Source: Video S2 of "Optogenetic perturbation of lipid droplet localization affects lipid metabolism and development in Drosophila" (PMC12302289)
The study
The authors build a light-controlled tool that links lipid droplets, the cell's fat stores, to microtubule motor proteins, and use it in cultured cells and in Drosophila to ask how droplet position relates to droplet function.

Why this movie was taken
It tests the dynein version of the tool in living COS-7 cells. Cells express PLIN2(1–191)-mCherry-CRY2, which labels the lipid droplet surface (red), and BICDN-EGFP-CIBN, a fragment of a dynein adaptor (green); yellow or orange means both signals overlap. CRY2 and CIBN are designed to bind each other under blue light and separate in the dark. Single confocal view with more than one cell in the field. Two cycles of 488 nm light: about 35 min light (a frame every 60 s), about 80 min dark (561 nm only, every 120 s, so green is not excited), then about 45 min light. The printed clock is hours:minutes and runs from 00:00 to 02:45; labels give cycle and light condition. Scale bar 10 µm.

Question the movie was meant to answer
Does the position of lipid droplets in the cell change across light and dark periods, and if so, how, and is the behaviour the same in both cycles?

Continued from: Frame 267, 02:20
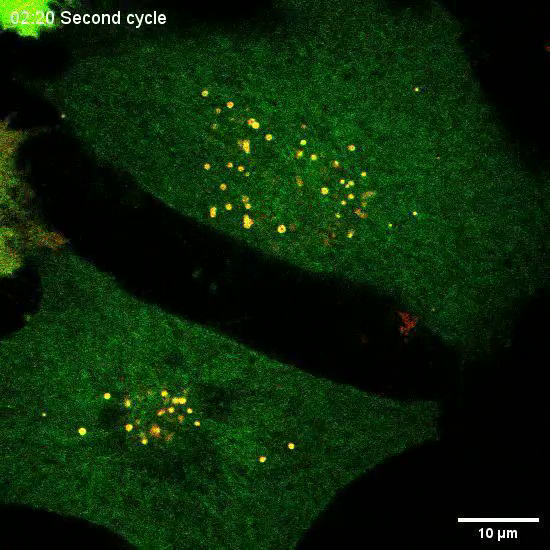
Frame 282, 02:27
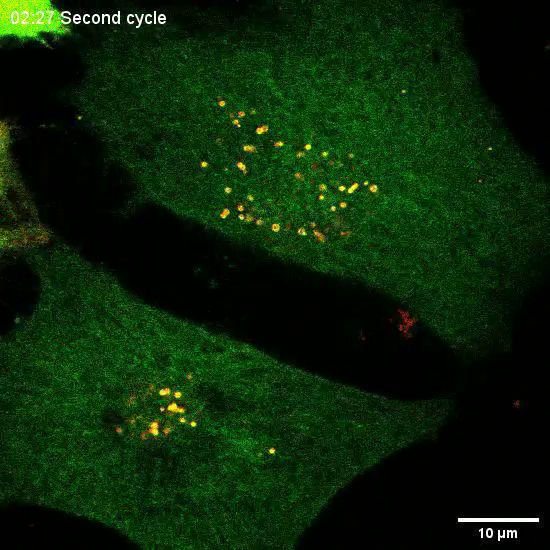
Dynein draws the lower cell's last lateral droplets toward its central cluster, which leaves that cell more completely gathered than a few minutes ago. The well-loaded droplet facing the neighbouring cell creeps until about 02:24, then speeds up and probably reaches the cluster's edge, 4–5 µm farther in. Its companion vanishes by 02:24, either absorbed or out of plane. On the opposite flank, two droplets become three by 02:23, then dwindle to one by 02:27. One fades while shifting inward, but fusion or focal loss could also lower the count.

The upper cell stays near steady state: its droplets rearrange into an arc facing the gap and a short row, with little change in spread. Its upper-left droplets drift about 2.5 µm inward; nearby edge retraction, mostly after 02:24, could contribute. Small peripheral droplets keep appearing and disappearing, one after moving nearly 4 µm inward, so sparse late delivery probably continues.

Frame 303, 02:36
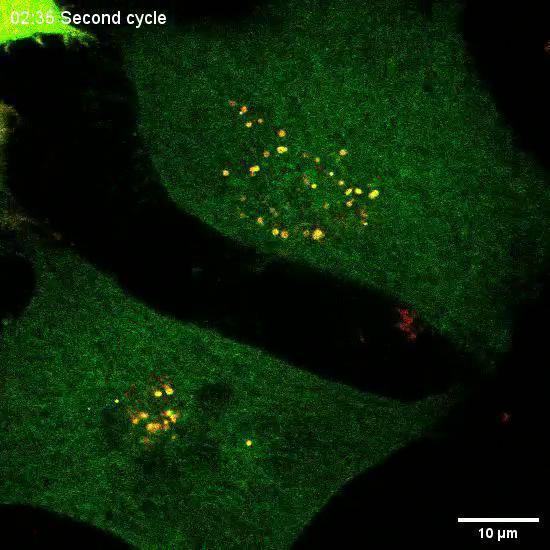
Dynein-linked droplets keep converging in both cells, but in the upper cell, cell-shape change now explains part of the shift. Its edge toward the upper-left neighbour withdraws by about 5–6 µm at the far corner, and by 2–4 µm nearer the gap, and smooths into a concave arc, probably through actomyosin contraction between adhesions. Nearby droplets move roughly 1–3 µm inward, while those opposite stay put, so the one-sided narrowing of their field cannot be credited to dynein alone. The small peripheral droplets now show only intermittently, and the gap-facing arc loosens as some droplets pack together.

In the lower cell, the cluster tightens. My "last lateral droplets" was premature: a second one reappears by 02:28, pauses until 02:30, then probably runs about 6 µm to the cluster by 02:32. The outer droplet slips back about 1 µm before moving some 4 µm inward by 02:36. Edges there barely move, so intermittent dynein runs, probably opposed by kinesin, fit best.

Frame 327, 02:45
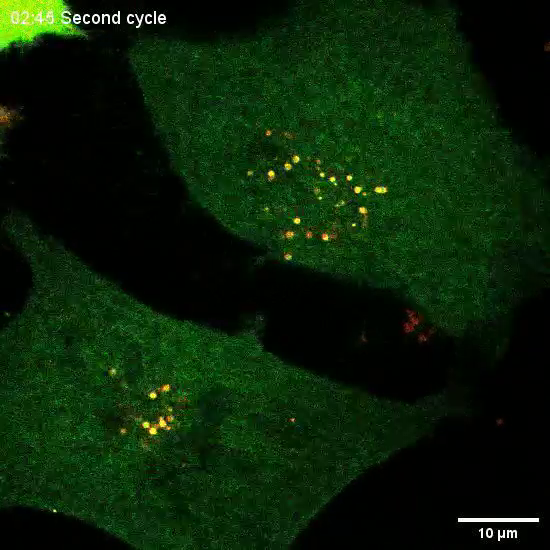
Dynein-linked droplets finish the second light period gathered around both cell centres, as in cycle one, with late convergence still mixed with cell-shape change. The upper cell's edge toward its upper-left neighbour withdraws about another 3 µm, while nearby droplets move roughly 3–5 µm inward and those opposite hold their places. Retraction probably carries part of that shift, with dynein adding the rest. Small adaptor-bearing droplets flicker at this cell's periphery until about 02:43; one by the gap brightens by 02:45, perhaps entering focus. The faint adaptor streaks again point toward the droplets in both cells, consistent with tracks that converge there.

The lower cell's cluster tightens until about 02:43, then loosens slightly. Its outer droplet disappears by 02:38, and a few small outliers remain.

Across the movie, droplets gather within minutes of light and spread more slowly in darkness. That repeatable gathering supports motor coupling through CRY2–CIBN, although release was never seen and the crowd cleared somewhat faster in the second cycle.

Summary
Blue light should join CRY2 on the lipid droplet surface to CIBN on the BICDN fragment, which recruits dynein and carries droplets toward microtubule minus ends. At 00:00 droplets fill the lower cell and crowd one margin of the upper. Adaptor builds up on them within two minutes, and they stream inward, often in files suggesting shared microtubules. The upper crowd is mostly gone by about 00:06, and most of the periphery is clear by about 00:14 to 00:23, after which droplets trade places around the cell centres in loose groups that form and come apart.

In darkness the gathered pattern holds for several minutes, then loosens from about 00:40 to 00:46, as expected if CRY2 slowly lets go. The lower cell spreads mostly by about 00:58; the upper cell spreads gradually until about 01:35, probably through kinesin, and rebuilds its marginal crowd from about 01:12. Light from 01:57 restores inward streaming by 01:59, with most clearance complete by 02:13. At 02:45 droplets remain gathered, although upper-cell edge retraction contributed to some inward shifts.

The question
Yes: droplets gather inward in light, spread outward in darkness and gather again. Compare 00:00 with 00:32, then 01:40, 02:04 and 02:45. Direction, timing and broad outcome match between cycles: both first lit images, 00:00 and 01:57, show similar adaptor loading before transport, and both lead to clear streaming within two minutes. The upper cell's crowd clears somewhat faster the second time.

The movie answers the position question clearly for these two cells, but the mechanism only partly. Gathering repeats, whereas dispersal was followed once. BICDN was unseen in darkness, and the edge retracts in both light periods. No unlinked control is in this movie, but elsewhere in the study a motor-free cell under blue light keeps its droplets largely in place, and the kinesin version sends them outward. That makes blue light or the CRY2 anchor alone an unlikely cause.

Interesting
1. The upper cell's marginal crowd re-forms in the dark in roughly its original region (00:00, 01:40). Converging microtubule plus ends or tethering could hold droplets there. The return is clear, the cause a guess. Dispersal in other cells needs microtubules, and kinesin-2 is a candidate alongside kinesin-1 (PMC4446796). Imaging EB1 and organelle contacts, with each kinesin knocked down, would test it.

2. Many droplets leave the imaged plane during gathering: the upper cell falls from about 130 counted to 40, then recovers to about 100 in darkness; the lower falls from about 90 to 30 and recovers to about 50. Movement into thicker cytoplasm around the nucleus, which this low plane seems to miss, is therefore likelier than wholesale fusion, with moderate confidence. Z-stacks with a neutral-lipid dye and volume measurements would decide.

3. Droplets pause, run and sometimes slip outward under constant light, and the upper cell never forms one tight cluster. Motor opposition or track switching could explain this, with moderate confidence. Faint adaptor streaks point toward the gathered droplets, as converging microtubules would. Subsecond imaging with labelled microtubules and a centrosome marker, with and without kinesin depletion, would separate these.

